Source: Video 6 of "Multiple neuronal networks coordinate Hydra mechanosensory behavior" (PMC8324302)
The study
The authors hold Hydra vulgaris, a small freshwater cnidarian with a diffuse nerve net, in microfluidic chambers about 110 µm tall, press on the body with an air-driven valve, and image calcium in neurons or epitheliomuscular cells. They repeat this in animals with parts of the body cut away.

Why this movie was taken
It belongs to the resection experiments. The animal was cut lengthwise along the midline from mouth end to foot ('bisected'), removing about half the tissue while keeping neuron types from both ends, as a control for injury; resected animals were imaged 6–12 h after cutting. No stimulus is given ('No stim'). Neurons express the calcium sensor GCaMP6s (green, brighter when calcium rises). Widefield imaging, about 16 frames per second for 100 min in the full protocol; playback about 100×. No clock or scale bar. Top: the animal, with a dashed blue outline labelled as the peduncle ROI. Bottom: mean fluorescence of that ROI (blue trace, drawn in full throughout), with a grey vertical line as time cursor.

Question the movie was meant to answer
What spontaneous neural calcium activity, if any, occurs in a lengthwise-bisected animal, where, and in what temporal pattern?

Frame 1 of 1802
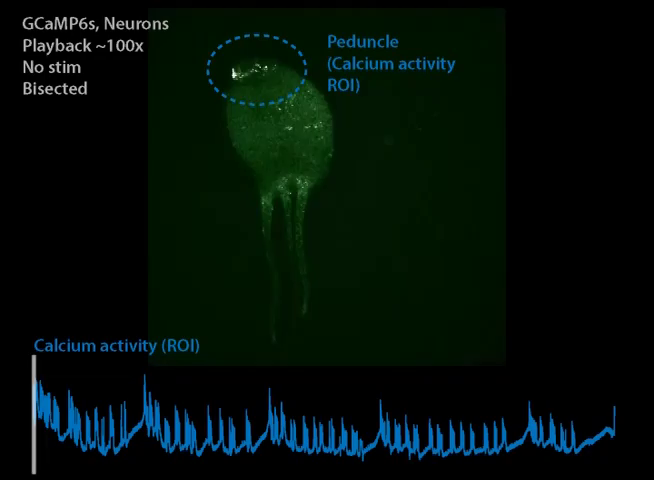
This is half a Hydra: a two-layered epithelial tube with a foot at one end and a mouth ringed by tentacles at the other, here cut lengthwise so that both ends remain. The epitheliomuscular cells shorten or lengthen the body, and a diffuse nerve net coordinates them. From other work, neurons concentrate in the head and in the peduncle just above the foot, and the contraction-burst network fires synchronously in the peduncle as the body contracts; separate rhythmic-potential networks are linked to other behaviours, including elongation. With no pressure applied, the movie asks whether this intrinsic rhythm survives loss of about half the tissue.

At the start the body is a compact ovoid, probably contracted or only partly extended, with at least three long tentacles. A cluster of peduncle neurons gives by far the strongest GCaMP6s signal, and the ROI trace begins high, consistent with elevated calcium during a burst. Weaker points mark neurons scattered in the column and gathered at the tentacle bases, so labelled neurons persist at both ends. One frame cannot separate firing from dense cell packing or high sensor expression. The full trace already shows repeated transients on slow baseline swells, and the swells could partly reflect the body changing shape within the fixed ROI.

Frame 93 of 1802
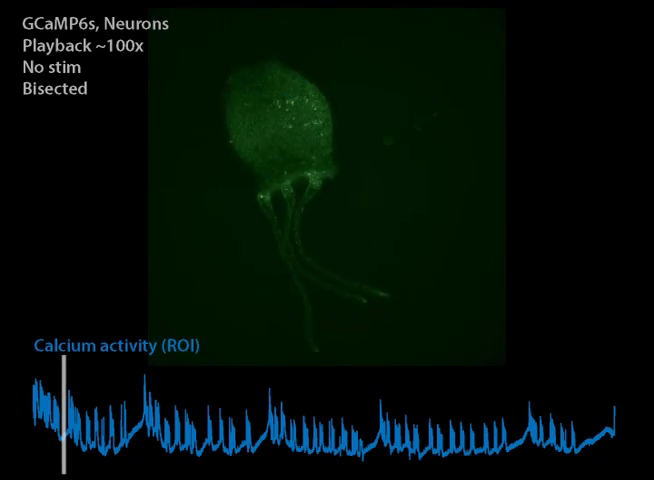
The peduncle neurons are finishing a contraction burst and falling silent, which shows that this network still fires as a unit without stimulation in the half animal. Over roughly five minutes the cluster lights as a group four times, a minute or so apart at first; it only dims between the early lightings, goes dark for about a minute before the last one, and is now dark again. That settles the earlier doubt: dense packing or strong sensor expression alone could not switch the whole group off, while column and tentacle-base neurons stay visible.

The ROI trace steps down through closely spaced transients to a trough. The body keeps almost the same compact outline and covers slightly less of the ROI, while tissue brightness inside the ROI falls far more than in the mid-column, so the fall is mostly real calcium decline, as overlapping transients give way to clearance.

The tentacles shorten with each lighting and re-extend in the gaps, reaching their longest now that the network is quiet. Before the last lighting they are already short one sample (13 seconds) ahead of the row's visible flash. This suggests shared drive to tentacle muscle that relaxes between bouts, although they were also long at the bright start.

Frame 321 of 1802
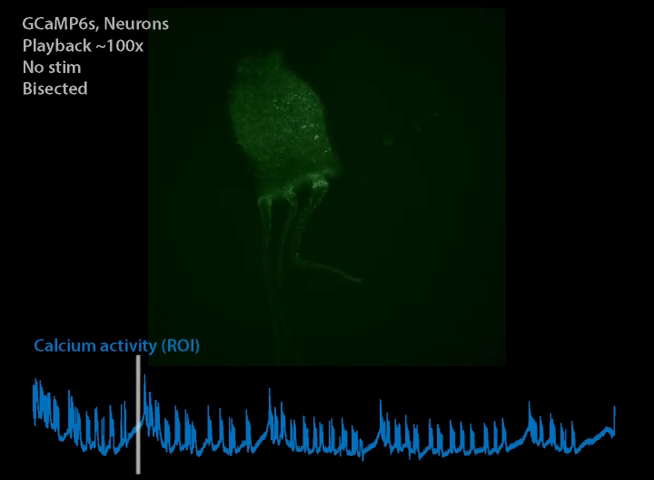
The half animal is now in a quiet phase between bouts of firing, and it has begun to elongate. For most of the roughly 13 minutes since the last note, the peduncle network kept firing synchronously: first a two-minute train of closely spaced lightings, then four separate bouts roughly 1.5–2.5 minutes apart, the last about two minutes ago. The body barely changes shape through this, probably because each bout keeps the epitheliomuscular cells contracted before they can relax.

Once the bouts stop, the column narrows and its foot end pushes out. In other work the rhythmic-potential network RP1 is thought to drive elongation (PMC7452734), but column and tentacle-base neurons show no clear coordinated flash in samples 13 seconds apart, which could miss brief pulses.

The ROI baseline climbs while the peduncle neurons look dark. Tissue fills more of the ROI, from about 52 to 57 percent of its area, without becoming brighter, so the ramp is extending tissue entering the ROI rather than burst firing. All tentacles shorten around the last bout, but single tentacles also shorten while the peduncle is silent, which weakens a purely shared drive.

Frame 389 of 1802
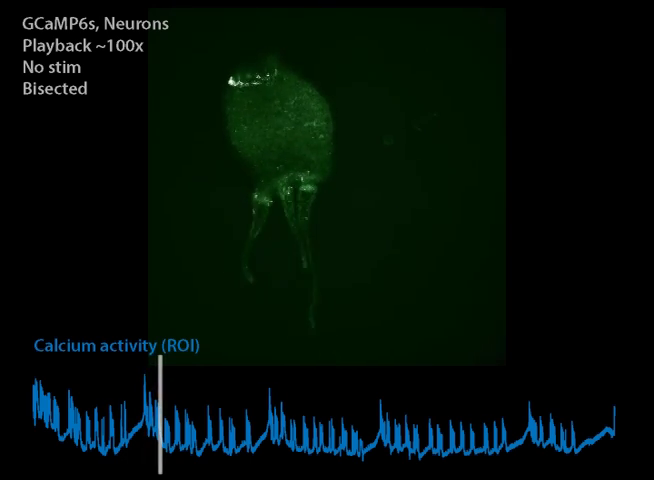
The peduncle network has ended its silence with a new contraction burst, and the half animal has pulled itself back into an ovoid. For about 80 seconds the column keeps narrowing and lengthening while peduncle neurons stay dark, completing a silence of three and a half minutes. The network then ignites: in the first lit sample, 13 seconds after the last dark one, the column is already about a tenth shorter, and within another half minute it is short and wide. That speed fits excitation of the longitudinal epitheliomuscular cells, whereas the extension built up over minutes. The cluster then goes nearly dark and relights at least three times in under two minutes without the body re-extending, so the repeated firing probably holds the contraction.

The tallest transient rides on the ramp, and the baseline falls once the body shortens. This supports tissue filling the ROI as the cause of the ramp, so peak height overstates the calcium rise.

Tentacles are still long for about half a minute after the first lighting, then shorten with the second one, partly re-extend as the cluster dims, and shorten again. The column therefore responds first and the tentacles later, a loose, delayed coupling to the burst. Brighter points at their bases now could be neurons firing or merely bunching as the tissue shortens.

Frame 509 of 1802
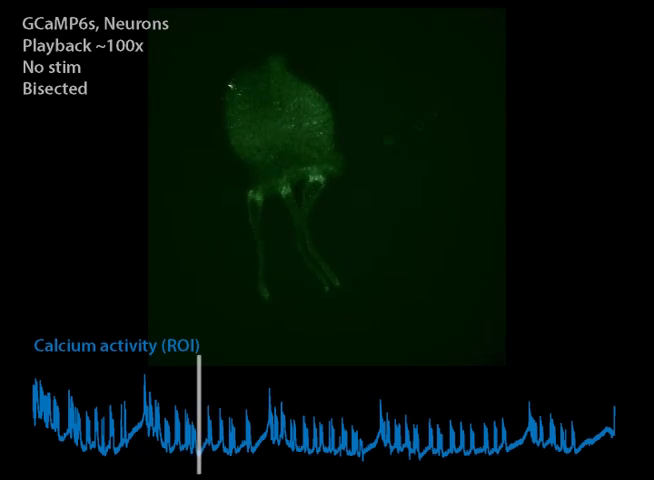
The peduncle network has gone back to short, separated bouts after the big contraction burst, and the half animal stays contracted. After little more than a minute of silence it fires two bouts nearly two minutes apart, then three more crowded into the last two minutes, on a low, nearly flat baseline. The column remains ovoid, with only a small foot-end nub becoming clearer, so each bout probably renews epitheliomuscular tone before slow extension can begin.

Now one or two points remain lit at one edge of the cluster. The whole row was bright 13 seconds earlier, so these are probably the last cells to clear calcium or stop firing after the bout rather than cells firing alone; they add little to the ROI mean.

The tentacles lengthen greatly during silence, shorten around each bout, and lengthen again. Before the second bout, two of them are already short in the last dark sample while the third is still long, and others stay short in dark samples just after a bout. Tentacle contraction is thus grouped with the bouts without being locked to the visible flash, and individual tentacles differ in length.

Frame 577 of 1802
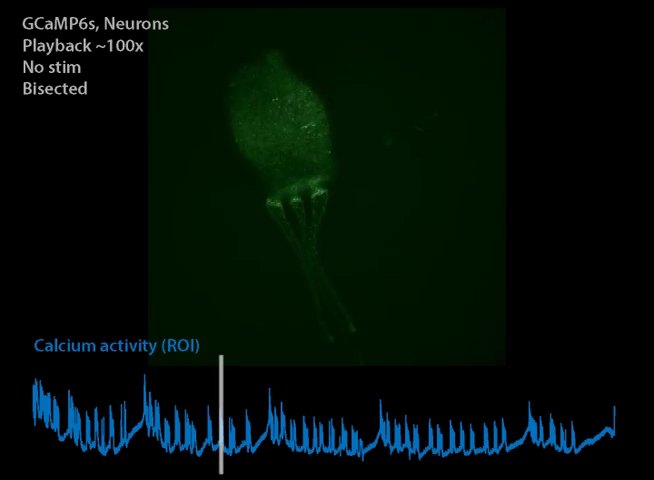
The peduncle network fires one separated bout and falls silent again, and in the gap the half animal begins a small extension. Over nearly four minutes the cluster is dark for over a minute, bright in two successive samples during a single group of transients, then dark once more. The column is now slightly narrower and longer as the trace reaches the edge of its next group, so these short gaps probably allow some epitheliomuscular relaxation that the next bout cuts off.

The tentacles give the clearest link to firing so far. They stretch very long during silence; when the cluster first lights, at least one has shortened while another remains long, and within about 40 seconds all are short. They re-extend just as quickly once the cluster goes dark. This fits staggered recruitment of tentacle muscle, though the driving neurons are not identified.

The earlier lone points go dark before this bout, and the cluster is brightest at that same edge, making slow calcium clearance from bright cells plausible.

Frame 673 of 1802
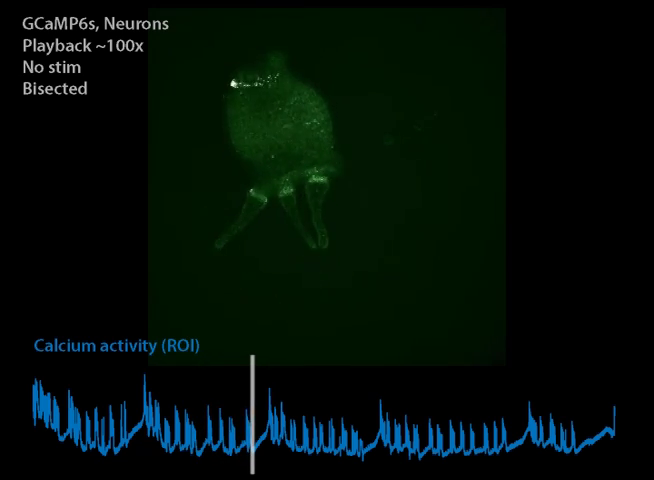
The peduncle network is still running its slow rhythm of separated bouts. The cluster lights three times, about two and then nearly three minutes apart, and goes dark in between. Each time the same row of peduncle neurons lights, brightest at the same edge, so the same cells are probably recruited in each bout. In the longer silent gap the body slims slightly; when the cluster is bright it is a little rounder, consistent with each bout briefly topping up longitudinal epitheliomuscular tone.

The tentacles shorten during each bout and re-extend into long, curved threads between them, but not always from its start: at the first sample of the second bout they are still long. They also contract in silence: two are short beside one long neighbour before the second bout, and all shorten together in the dark gap before the third. Tentacle contraction may therefore have its own drive, or follow pulses missed between samples.

The cluster is bright when the time cursor has already passed each group of transients, by nearly half a minute here, so image and trace are out of step and fine timing cannot be read from the cursor.

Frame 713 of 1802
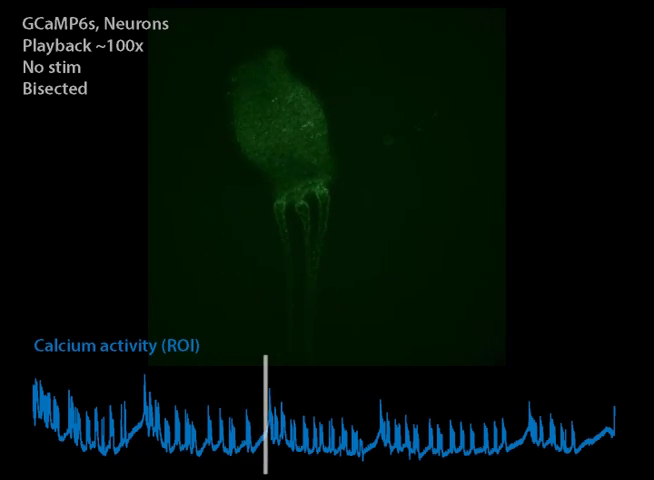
The peduncle network has fallen silent and the half animal is elongating again, in a second cycle of quiet extension like the one before the earlier large burst. Within about 20 seconds the bright row of neurons goes dark, and it stays dark for roughly two minutes. Over that time the column slims steadily and its head end moves away from the foot, while the trace ramps up to the edge of its next tall transient. A ramp without lit peduncle neurons again favours tissue redistributing within the ROI.

This silence is not much longer than the preceding gap, yet the body extends more, so my idea that each bout simply cuts off passive relaxation looks incomplete. An active elongation drive is possible, but no coordinated column flash shows it here.

The tentacles recover faster than the body. Two are long by the first dark sample; the third lags, still short with a bright, bent tip, then lengthens until all hang nearly parallel. That stagger suggests local control of tentacle muscle.

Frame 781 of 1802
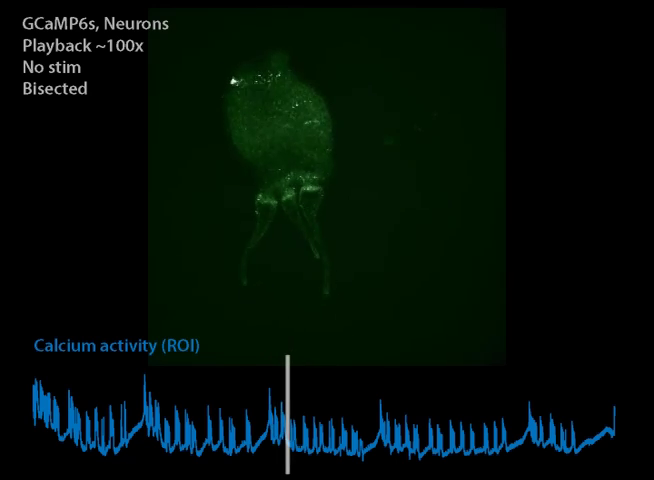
The peduncle network has ended its silence with a cluster of repeated bouts, so quiet extension again leads into contraction. The body stays dark and keeps extending for more than another minute, then the same row of neurons lights, goes almost dark, relights, goes dark and is bright now. The burst begins about 21 minutes after the previous one, which points to a slow cycle surviving in the half animal.

The column is clearly shorter and wider in the first lit sample, 13 seconds after the last dark one, then becomes a little rounder over the later bouts. Repeated bouts may build longitudinal muscle tone in steps. The small foot-end nub remains.

The tentacles stay long at the first lighting and shorten by the second. Most re-extend in the dark gap while one lags, and all are shorter again now. This repeats the weak response at burst onset, although brief contractions could be missed.

Column points and tentacle bases are also brighter now, perhaps from wider neural recruitment, though tissue bunching could contribute.

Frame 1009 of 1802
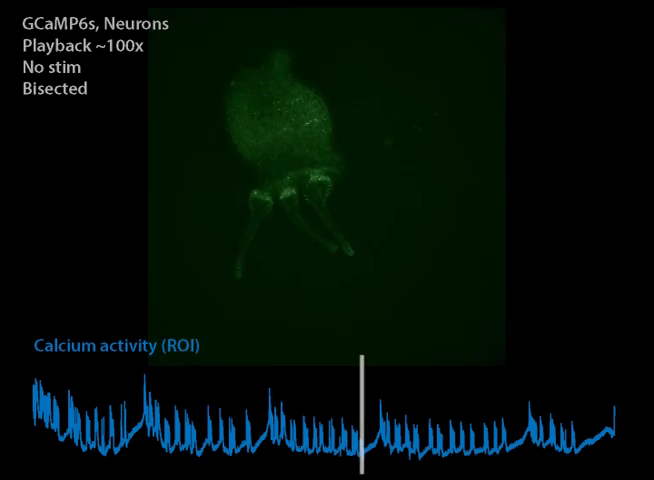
The half animal has spent nearly 13 minutes in its contracted phase, with the peduncle network firing short, separated bouts and now falling silent. After the previous lighting fades, the same peduncle row lights in eight further bouts, mostly one to two minutes apart, on a nearly flat trace baseline. The column stays ovoid with its foot-end nub, which fits repeated bouts maintaining longitudinal muscle tone. The row was lit in the sample just before this one, so the silence is only beginning and elongation has not visibly begun.

The column points and tentacle bases are dimmer now than at the previous note, when the row was lit, despite an almost unchanged body outline. This favours real calcium changes in wider neurons over tissue bunching, at least in the column.

The tentacles usually shorten around the bouts but also contract singly or together while the row is dark, and they are partly shortened now, so their coupling to bouts remains loose.

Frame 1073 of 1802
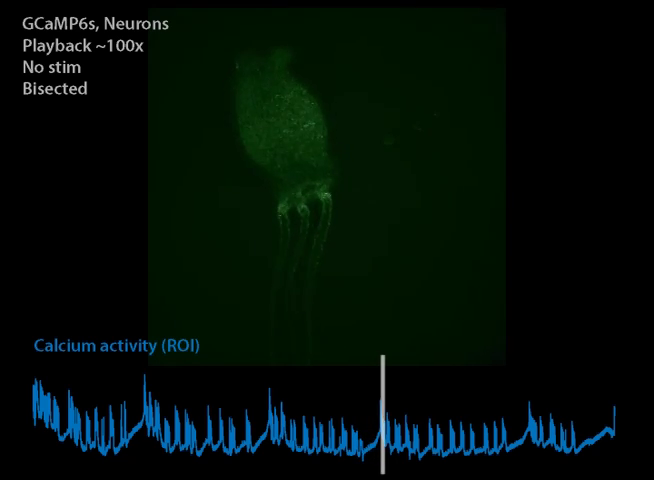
The half animal enters a third cycle of quiet extension, so the slow alternation persists. The peduncle cluster stays dark in every sample over about three and a half minutes, longer than the usual one to two and a half minutes between bouts.

The tentacles shorten slightly at first, then lengthen over about two and a half minutes into thin, almost parallel threads, with one lagging. The column slims gradually over the same minutes and faster in the last half minute, when it clearly lengthens and its tentacle bases draw together. Tentacle relaxation and body extension therefore overlap, with the body's fastest change last. The late speed-up suggests active elongation, possibly by circular muscle, but no coordinated column flash shows its drive in samples 13 seconds apart.

The cursor is on the tall transient while the cluster is dark and the body extended, which supports an image–trace offset. Taken from the animal itself, the ROI signal rises in step with the slimming: tissue cover grows from about 53 to 60 percent while its brightness stays level. Tissue filling the ROI therefore explains the ramp, without diffuse calcium in the column.

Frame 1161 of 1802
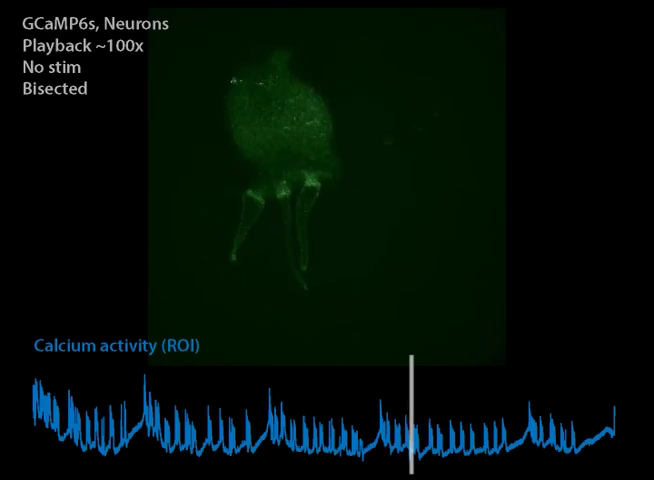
The peduncle network has ended the third quiet extension with a cluster of repeated bouts, and the half animal has shortened back into an ovoid. The column is at its longest in the last dark sample, about 13 seconds into this interval; in the next the row is lit and the column already shorter and rounder. The row then goes dark and relights three more times, a little over one to nearly two minutes apart, the last weakly now. This burst begins about 19 minutes after the previous one. Extension builds over minutes and collapses in seconds, as in both earlier cycles, fitting rapid longitudinal muscle activation by a peduncle network that survives the cut.

The body shortens only after the cursor has passed the tall transient, which again supports an image–trace offset.

The tentacles join unevenly: one shortens first while two remain long, all are shorter at the second lighting, and they re-extend as the row darkens. They also shorten in dark samples just before the third and fourth lightings, with individual tentacles out of step. Bouts probably recruit tentacle muscle, but each tentacle also seems to have local control.

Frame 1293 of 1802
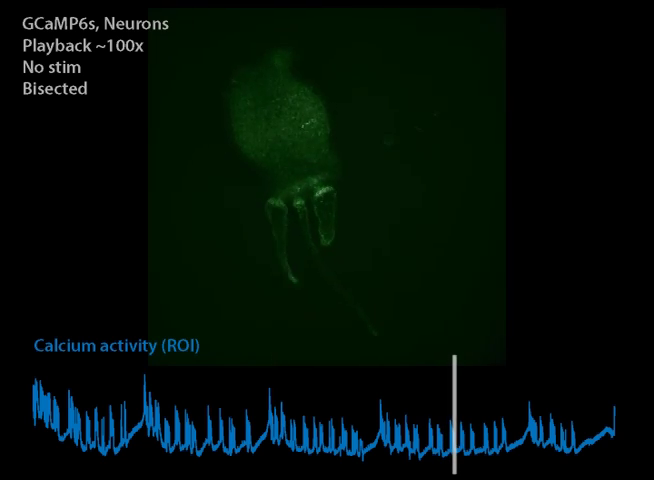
The half animal is back in its contracted phase, and the peduncle network continues its separated bouts. After the weak lighting at the start fades, the same row lights about 65 seconds later and stays active at its brightest edge for nearly a minute, then lights again about three minutes after that and once more roughly a minute and a half later. It has been dark for the last minute and a half. The column stays ovoid with its foot-end nub and slims slightly toward the close, a modest relaxation rather than a full extension.

Two tentacles mostly follow the bouts, shortening around each and re-extending in between, but they also contract in the dark: one is short and the other very long at the close. The third behaves differently. It shortens and thickens in the bout near the middle of the interval, lengthens only partly, then stays short and swollen through the next bout and the silence after it, beside long neighbours. Bouts thus probably recruit tentacle muscle, but local control can hold one tentacle contracted alone. The driver of that sustained contraction is not visible here.

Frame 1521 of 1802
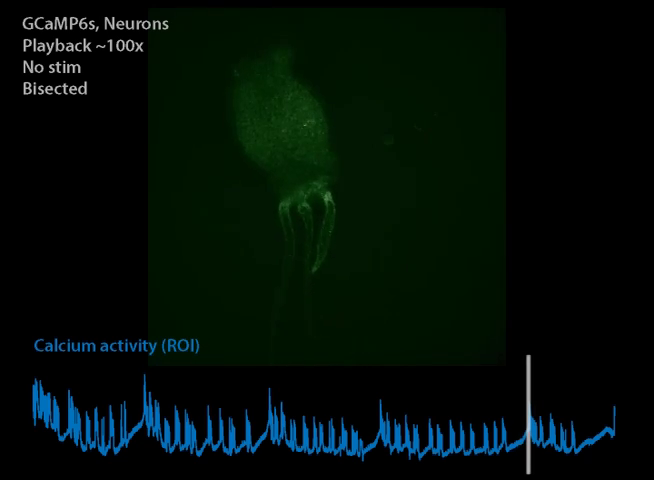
The half animal completes its contracted phase and enters a fourth cycle of quiet extension. The peduncle network fires six more bouts, one to nearly three minutes apart, with the same row lit each time. It is then dark for about three minutes while the ROI baseline ramps. The contracted phase with repeated bouts lasted about 21 minutes this time, against about 18 and 15 in the two before, so the slow rhythm survives but is not strictly timed. The lit samples again fall after the cursor passes each group, by nearly a minute, supporting the image–trace offset.

The column stays ovoid until the last bout, then slims over the final three minutes as its tentacle bases draw together. Tissue covers more of the ROI as it does so, without becoming brighter.

One tentacle, already short and swollen, stays so through all six bouts and the silences between, rounds up almost into a ball for several minutes, and lengthens only in the last minute. Its neighbours meanwhile shorten around the bouts and stretch in the gaps. This sustained contraction of a single tentacle is strong evidence for local control. By the end the other two are long, thin threads, so tentacle relaxation and body extension overlap.

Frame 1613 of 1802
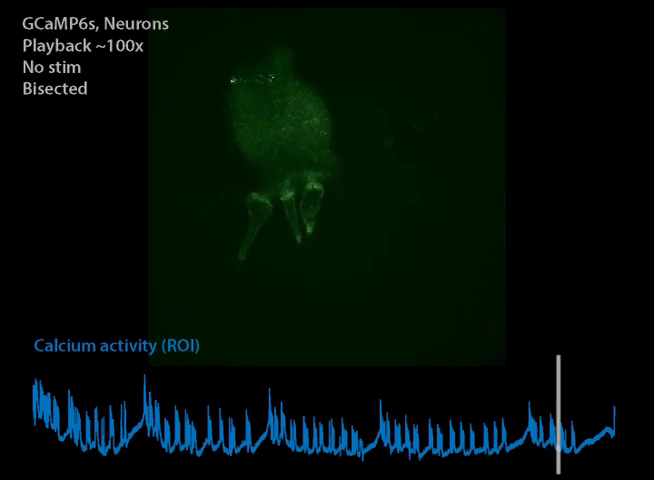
The peduncle network ends the fourth quiet extension with repeated bouts, and the half animal shortens back into a rounder ovoid, so extension has now led into contraction in all four cycles. The peduncle row stays dark and the column keeps extending for most of the first minute. The row then lights, about 25 and a half minutes after the previous burst began, and the body becomes rounder over the next minute. The same row lights four more times in the following four minutes, just under a minute apart at first, then after a longer gap, the last time weakly. The body does not return to its extended shape in those gaps, which fits repeated excitation sustaining longitudinal epitheliomuscular tone. The extended, dark body well after the cursor passes the tall transient again favours an image–trace offset.

The tentacle that had stayed contracted has re-extended by the time the burst begins, and is still long at the first lighting while a neighbour is already short. All are shortened at the second and last lightings, with partial re-extension between. One shortens in the long dark gap while its neighbours lengthen, so local control probably modifies a shared drive that depends on burst strength or phase.

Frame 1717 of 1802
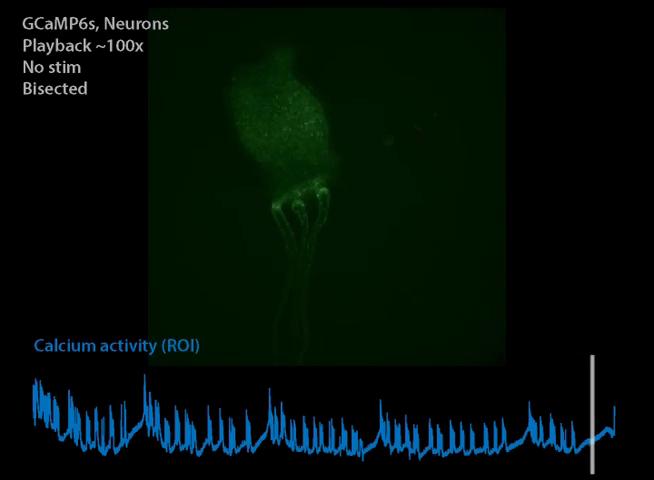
The half animal leaves its contracted phase early and begins a fifth quiet extension. The peduncle row lights twice more after the weak bout at the start, about one and a half and then nearly two minutes apart, and has been dark for the last two minutes or so. The column stays ovoid while these bouts recur, then slims in the silence as the tentacle bases draw together and the ROI baseline ramps. The silence starts only about eight minutes after the burst began, against about 15 and 21 in the two preceding cycles, so the switch out of repeated bouts is not set by a fixed timer or bout count.

The tentacles shorten around both bouts and re-extend unevenly between them. Once the row is dark they lengthen again, one shortens briefly alone, and all end as very long, parallel threads. Their relaxation overlaps the body's extension but is largely complete before the column is at its slimmest. No coordinated flash of column neurons shows what drives the elongation.

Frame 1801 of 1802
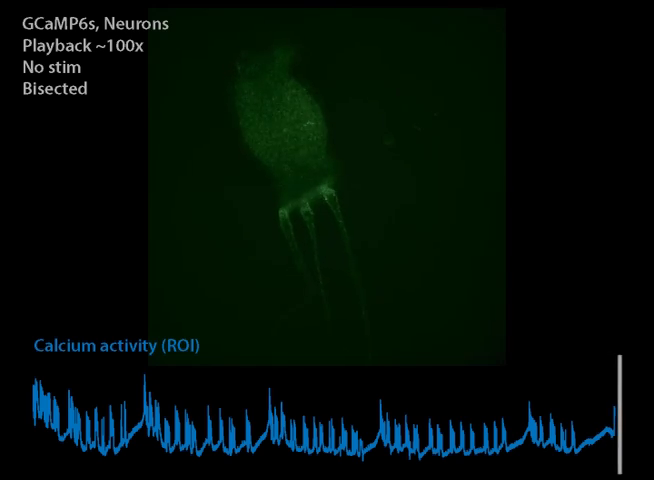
The half animal completes most of a fifth quiet extension, and the movie ends before a contraction is visible. Over nearly five minutes the peduncle cluster shows no group lighting, which makes this the longest silence, almost seven minutes in all. The column slims steadily and the head end moves away from the foot, until in the last half minute it shortens very slightly. The tentacles stay long and spread from converging threads into a splayed set, with only small, uneven adjustments. A few column points glow without flashing together, so the drive for elongation remains unidentified.

The ROI signal peaks and then dips slightly while the row stays dark. Tissue cover in the ROI does the same, so filling and slight withdrawal of tissue account for both. The trace jumps at its very end, probably the start of another burst, but no matching lighting appears in these frames. The cursor finishes about a minute beyond the trace's end, which directly supports the suspected timing offset: the trace is drawn slightly compressed, so its lead grows through the movie.

Overall, the bisected animal retains synchronous peduncle bouts, mostly one to three minutes apart, nested in an irregular cycle of roughly 19–26 minutes between large bursts, alternating contraction with quiet extension.

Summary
In this half Hydra, a peduncle neuron network fires in synchronous bouts, and the epitheliomuscular cells hold the body short or let it lengthen. The animal begins contracted and firing. Through most of the 100 minutes, bouts recur every one to three minutes while the column stays ovoid. The network then falls quiet for three to four minutes and the column slims. In four complete cycles, quiet extension gives way to repeated bouts and shortening within seconds to a minute (from about 19, 41, 60 and 86 min), so large bursts begin 19–26 minutes apart. A fifth extension begins near 93 min and lasts almost seven minutes; the trace jumps at its end with the body still long. Tentacles usually shorten around bouts but also contract singly. The muscle link is inferred from body shape, since only neurons carry the sensor, and no coordinated column flash reveals what drives elongation.

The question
Largely yes. Spontaneous activity clearly persists: the same peduncle row lights as a group about 50 times, as at frames 1 and 781, and is dark at 1293 and 1801; the edge point at 509 is the tail of a bout. The pattern is short bouts nested in an irregular slow cycle; frames 321–389, 713–781, 1073–1161 and 1521–1613 show the switch from quiet extension to contraction. Column points also brighten modestly when the row is lit, even at matched body width, which fits a contraction-burst circuit running the length of the body (PMC11452936). Their order relative to the row is unresolved in samples 13 seconds apart. The trace is drawn about one percent short, so it leads the images by about 13 seconds early and nearly a minute late. The uncut animal in Video 2 lights a similar number of times (about 58), but stays mostly ovoid, with its longest pause, about six minutes, late in the recording. With one animal each, it remains open whether the slow cycle reflects the cut or individual variation.

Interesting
1. Each of the four large bursts begins when the column has slimmed to nearly the same width, about four fifths of its contracted width. Stretch or water accumulation could trigger firing, as proposed for Hydra's contraction cycle (PMC7452734). But the fifth extension becomes slightly slimmer and stays so for about a minute without a visible burst. Confidence is low. Changing osmolarity or holding body width fixed while imaging the peduncle would test it. The ROI ramps before bursts are not evidence for a neural build-up: tissue fills more of the ROI without becoming brighter.

2. One tentacle stays short and swollen for about 14 minutes (around frames 1261–1509) while its neighbours shorten and re-extend around some seven bouts. This could mean local control that modifies a shared drive. I am confident of the independence, less so of the cause. Tracking tentacle length and tentacle-base calcium at full frame rate, then in isolated tentacles, would test it.

3. One edge of the peduncle row is repeatedly brightest. It outlasts the rest in about a third of lightings but is seen first in only about a tenth, which favours slow clearance, longer firing or more sensor over leading the bout. Damage from the cut is also possible. Confidence in any cause is low. Full-rate onset timing, expression normalization and local ablation would distinguish these.

